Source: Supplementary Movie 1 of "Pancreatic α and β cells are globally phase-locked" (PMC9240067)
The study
The authors hold isolated, intact mouse islets in a microfluidic chip, change the glucose in the perfusion solution, and record calcium in identified α and β cells to learn how the two cell types' activities relate.

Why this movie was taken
It is the basic recording of one islet from a Glu-Cre+; GCaMP6f f/+; Ins2-RCaMP1.07 mouse during a glucose change. Green is GCaMP6f, a calcium sensor in α cells; red is RCaMP1.07, a calcium sensor in β cells. Both brighten when calcium rises. Only a small share of β cells (about 9%) carry the red sensor, so most β cells are not visible. Single panel, spinning-disc confocal, 37 °C. The label at lower left gives the glucose: 3G is 3 mM, 10G is 10 mM. The printed clock (read as min:s) runs from 00:00 to 34:24; the supplement states 3 s per frame and a length of 1 hour, but distinct frames in this file appear to be about 6 s apart. Scale bar 50 µm.

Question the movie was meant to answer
What do calcium signals in α and β cells look like in 3 mM glucose, and do they change, and how, in 10 mM glucose?

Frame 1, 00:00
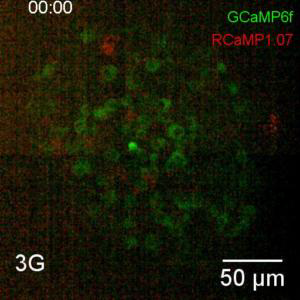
This is an intact mouse islet, a small endocrine organ in which glucagon-secreting α cells and insulin-secreting β cells sit side by side and sense the same glucose. In other work, low glucose leaves β cells with open KATP channels, so they are hyperpolarized, calcium stays low and little insulin is released. When glucose rises, their metabolism makes ATP, the channels close, calcium enters through voltage-gated channels, and gap junctions synchronize the β cells. α cells instead fire at low glucose, and their calcium entry drives glucagon release, which raises blood glucose. Going from 3 to 10 mM will test how each type's calcium responds and whether the two become linked.

At 3 mM, dozens of α cells are scattered through the optical section with unequal GCaMP6f signal. Many look like rings about 10 µm across, as expected for a cytosolic sensor kept out of the nucleus. The unequal brightness fits α cells caught at different points of independent activity, though sensor level and depth could also explain it. One small, round, very bright cell near the centre may be mid-transient, or may be damaged with persistently high calcium; later frames should tell. The few RCaMP1.07-labelled β cells are faint, consistent with resting calcium, while their unlabelled neighbours probably fill the dark gaps.

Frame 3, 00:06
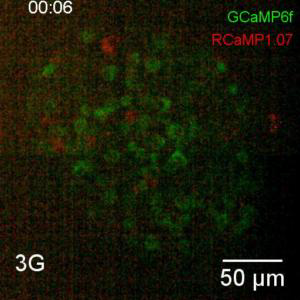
At 3 mM glucose one α cell has just ended a brief calcium rise that its neighbours did not share. The very bright cell near the islet centre has dropped to about its neighbours' GCaMP6f level within 6 s, while surrounding cells keep their positions, so a shift in focus is unlikely. That favours a transient over the persistent calcium overload of a damaged cell, the alternative I left open. Probably a burst of action potentials opened voltage-gated calcium channels, and pumps then returned calcium to the ER and out of the cell once firing stopped. Release from internal stores could look the same at this sampling rate.

Meanwhile an α cell near the islet's upper left edge brightens modestly and most others barely change, so this fall was not shared across the population. Whether the α cells as a group fire independently needs more events. The labelled β cells show no calcium rise beyond the noise.

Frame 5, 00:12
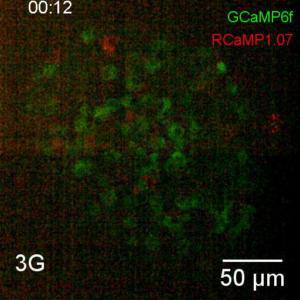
The α cells at 3 mM glucose still change calcium one at a time. The cell near the islet's upper left edge that brightened at 00:06 has already dimmed toward its neighbours' level, so its rise lasted roughly one or two sampling intervals. A small α cell near the upper right edge looks somewhat brighter instead, while most others hold steady. Opposite changes in separate cells argue against a shared focus or illumination change and fit each α cell following its own firing schedule, probably short bursts of calcium entry followed by pump-driven clearance. With only two or three cells changing so far, and modestly, independence is better supported but not yet measured.

The labelled β cells show no clear RCaMP1.07 rise, as expected if open KATP channels keep them quiet at this glucose.

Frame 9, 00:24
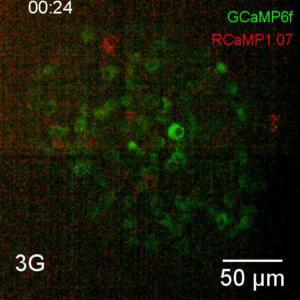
Individual α cells at 3 mM glucose now show strong calcium rises, which makes the case for independent firing firmer than the modest changes before. One α cell near the islet centre goes from its neighbours' level at 00:18 to by far the brightest GCaMP6f signal at 00:24. Its whole cytoplasm is lit around a dark, off-centre nucleus, while the α cell just below it barely changes. If gap junctions or a shared local signal drove these rises, such a close neighbour should probably have responded too. The small cell about 40 µm away rises in the same interval. It is the cell that was very bright at 00:00, so it is a repeatedly firing α cell rather than a damaged one. It fired then without the central cell, so their joint rise now is probably coincidence.

Another α cell, in the lower half of the islet, brightened at 00:18 and has already faded, consistent with a short burst of calcium entry and quick clearance. The upper right cell instead stays bright for 12 s, so either its activity is longer or its baseline signal is high. The labelled β cells show no clear rise.

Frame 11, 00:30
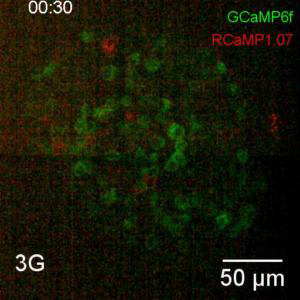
The two α cells that rose together at 00:24 have both let their calcium fall within 6 s, so these were short transients. The central cell drops to only modestly above its neighbours' GCaMP6f level, and the small one about 40 µm away fades nearly into the background. Probably their firing stopped, calcium channels closed, and pumps cleared the calcium. Because the small cell had fired without the central one at 00:00, their shared rise and fall is probably coincidence.

The upper right α cell also dims, which favours a longer bout of activity over the high baseline I considered. Just below the central cell, signal now fills the gap toward its neighbour. This is probably a modest, delayed rise in an adjoining α cell, so the case against local signalling is weaker than I put it. A slight focus shift could add to it, but the islet's quiet cells keep the same pattern and sharpness as before, so a shift large enough to create it is unlikely.

The labelled β cells show no convincing calcium rise.

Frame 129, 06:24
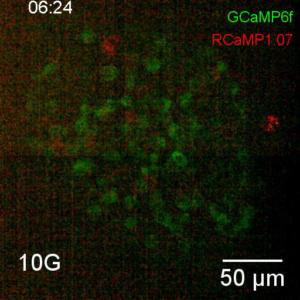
The perfusion label changed to 10 mM glucose at 05:00, and the α cells have not gone silent; they have just been at their busiest. At 05:42 and 05:48 about eleven of some sixty α cells are bright at once, against roughly three to five at 3 mM, but they start and stop at different times. One left of centre is bright until 05:54 and quiet by 06:00, while a lower cell fades by 06:00 and fires again at 06:06. Near the centre one cell has been bright since about 05:18, whereas its neighbour fires only at 06:06 and 06:12, so they are not locked in step. By 06:24 almost no α cell stands out. That could be glucose or β-cell inhibition beginning, or just a chance lull in unsynchronized firing.

The labelled β cells have not switched on; their RCaMP1.07 stays at its 3 mM level. The speckled one at the right edge has brightened, but that climb was gradual and began while the islet was still in 3 mM, so it is not a response to the new glucose. In other work β cells take minutes to metabolize new glucose and close their KATP channels, so these are probably still in that lag.

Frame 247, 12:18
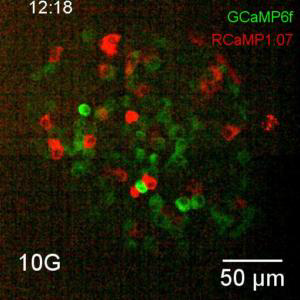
The β cells have now switched on, one after another rather than all at once. Labelled cells cross half of their RCaMP1.07 rise between 09:42 and 11:36, about five to six and a half minutes after the 10 mM label, with outer cells tending to lead; calcium then stays high through 12:18. In other islets the first responders also lie nearer the periphery (PMC9506623). Probably glucose metabolism has closed KATP channels, and depolarization holds voltage-gated calcium channels active. A spread of nearly two minutes means coupling did not lock the onset, though it may have helped recruit late cells.

The α cells nearly fell silent first. From about 08:00 to 10:30 only one or two of some sixty are bright at a time, a drop that began before any labelled β cell rose. Glucose acting on α or δ cells directly is one likely cause; earlier activity in unlabelled β cells is another. α firing then returns during the β plateau, without a shared rhythm. One α cell wedged between two active β cells brightens at 12:00, fades by 12:06 and is brightest at 12:18. Two touching α cells lower in the islet follow mostly separate courses, and another stays bright throughout. β activation therefore does not abolish α calcium; glucagon release is not measured here.

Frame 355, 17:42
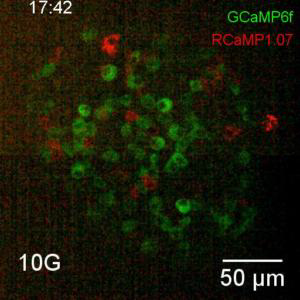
The α cells, which fired separately at 3 mM glucose, now rise as a population once per β-cell oscillation. The β plateau lasted until about 13:30. Then dozens of α cells began pulsing together, every 18 s at first, beside shallow β dips; as β calcium sank and its swings grew, the interval lengthened to about 40 s. In the latest cycle RCaMP1.07 fades in most labelled β cells from 17:12 to 17:24 while most α cells stay quiet. Two touching α cells lower in the islet brighten at 17:24, then dozens do by 17:30. By 17:42 most are fading, though still above their quiet level, and a few on the left and upper right peak only at 17:36. The right-edge β cell hardly changes, and labelled cells keep their positions, so a focus shift is unlikely.

The shared falls support gap-junction coupling among β cells. Probably β repolarization reduces an inhibitory signal, perhaps somatostatin from coupled δ cells: in other mouse islets, driving β cells with light excited δ cells through gap junctions and suppressed α firing through somatostatin receptors (PMC5767697). The repeated order favours phase-locking, but a common rhythm could look the same, so causation stays open.

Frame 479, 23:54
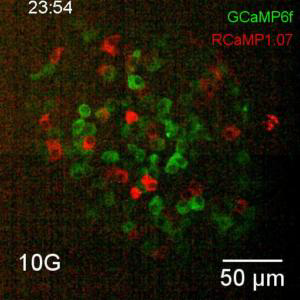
The β cells keep cycling, and the α cells keep firing together in the gap between β active phases: ten further α population pulses have followed since 17:42, mostly about 36 s apart. In the latest cycle RCaMP1.07 is high at 23:24, falls by 23:36, stays low through 23:48 and is high again across most labelled cells by 23:54. A few α cells brighten at 23:36, including the touching lower pair that also led near 17:24, and dozens peak at 23:42. The pair probably escapes inhibition earliest or is most excitable. One α cell was bright at 23:24, so β activity does not silence them all.

Most α cells are already dimming at 23:48, before labelled β calcium recovers. Renewed β activity may therefore not start their decline, although unlabelled β cells or 6 s sampling could hide an earlier rise. Recurrence supports phase-locking, with release from somatostatin a likely cause, but correlated timing cannot show which cell type drives the other.

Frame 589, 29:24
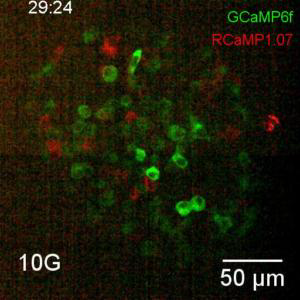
The islet has settled into a repeating α–β exchange in 10 mM glucose, with a whole cycle taking roughly half a minute. Dozens of α cells share high calcium at 28:54 while labelled β cells are low. β calcium rises by 29:06 and falls by 29:18, and new α cells fire by 29:24. At 29:12 nearly all α cells are quiet, as expected if β activity restrains them, probably through δ-cell somatostatin.

Some two dozen α cells already dim at 29:00 while labelled β calcium is still low, and most of the rest fade as it rises at 29:06. The α decline thus begins before visible β recovery, as I suggested at 23:54, and is completed during it. Central β cells peak about 6 s before several at the left edge, where nearby α cells also stay bright longer. This fits a gap-junction-borne β wave imposing local inhibition, though it is one wave, sampled coarsely.

The touching lower α pair fires among the first again, yet was also brightest at 29:06, favouring higher excitability. The right-edge β cell never cycles and is probably uncoupled or damaged.

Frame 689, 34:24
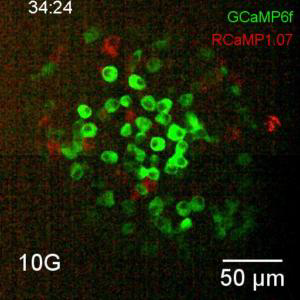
The islet still runs its α–β cycle in 10 mM glucose, about 30 s per round, so the difference from 29:24 is one of phase: that was the start of an α burst, this one is near its height. Most α cells that were bright at 33:54 fire again at 34:24, though an upper cell bright then is now weak, so participation varies.

Many α cells dim at 34:00 while labelled β cells are still low, again as if α decline begins before β recovery. β calcium surges by 34:06 with many α cells still bright, and by 34:12 nearly all are quiet. They stay quiet at 34:18 as β calcium falls, then rise together within 6 s. This lag fits a secreted inhibitor, probably δ-cell somatostatin, building up and clearing; in other islets α membrane potential took 15–20 s to recover after light-driven β activity stopped (PMC5767697). Intrinsic α refractoriness could contribute. The touching lower pair does not clearly lead this time.

Raising glucose thus turned scattered α firing, after a near-silent spell between about 08:00 and 10:30, into β-phased population pulses. What drives the coupling is untested here.

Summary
In islets, α and β cells sense the same glucose, with calcium entry driving hormone release in each. At 3 mM, scattered α cells fired brief, independent transients while labelled β cells stayed quiet. The label changed to 10 mM at 05:00. α cells kept firing separately and were busiest near 05:45, then nearly fell silent from about 08:00 to 10:30, a drop that began before any labelled β cell rose.

β cells switched on one by one between 09:42 and 11:36, outer cells tending to lead. Their calcium then held a plateau until about 13:30, during which several α cells fired again without a shared rhythm.

From 13:48, dozens of α cells pulsed together, at first every 18 s beside shallow β dips. As β calcium sank and its swings deepened, the two alternated, with α pulses in the β troughs, for the remaining twenty minutes. δ-cell somatostatin probably restrains α cells during β activity, but was not measured.

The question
At 3 mM, α calcium shows brief, unsynchronized transients in individual cells (00:06, 00:24, 00:30), with essentially no correlation between cells, and labelled β cells show no rise. In 10 mM, both change after a delay. α cells quieten, β calcium jumps to a plateau and then oscillates across nearly all labelled cells, and α cells fire about forty population pulses, mainly when β calcium is low. The sequences ending at 17:42, 23:54, 29:24 and 34:24 show this order.

The movie answers the descriptive question clearly for this islet. It answers only partly how tightly the phases lock, because sampling is about 6 s and most β cells are unlabelled. It does not show cause.

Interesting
First, α pulses are brighter and shared by more cells at 10 mM than at 3 mM, although high glucose normally lowers glucagon. They could be rebound firing after inhibition, with calcium partly uncoupled from secretion; in other mouse islets glucose lowered glucagon release without lowering stimulated α calcium (PMC3471958). I am confident of the calcium change, not the cause. Time-resolved glucagon measurement with a somatostatin-receptor blocker would test both.

Second, α cells quieten before labelled β cells rise. Glucose may act on α or δ cells directly, or unlabelled β cells may have started earlier. I am confident of the order among labelled cells only. Labelling all β cells, and repeating the step with the somatostatin receptor blocked, could separate these.

Third, the rhythm slows from 18 s per pulse near 14:00 to about 40 s between 17:00 and 20:00, then quickens to about 30 s. Changing β metabolic or ER-calcium feedback, or changing recovery from inhibition, could explain it. I am fairly sure of the trend. Metabolic or ER-calcium sensors would help.

Fourth, many α cells dim before labelled β calcium recovers (23:48, 29:00, 34:00). In a companion recording of this islet at 3 s, mean α calcium fell below half its peak before β recovery in six of eight cycles and together with it in two. α pulses may partly end themselves, or unlabelled β cells may rise earlier. Optogenetically holding β cells silent would test this.

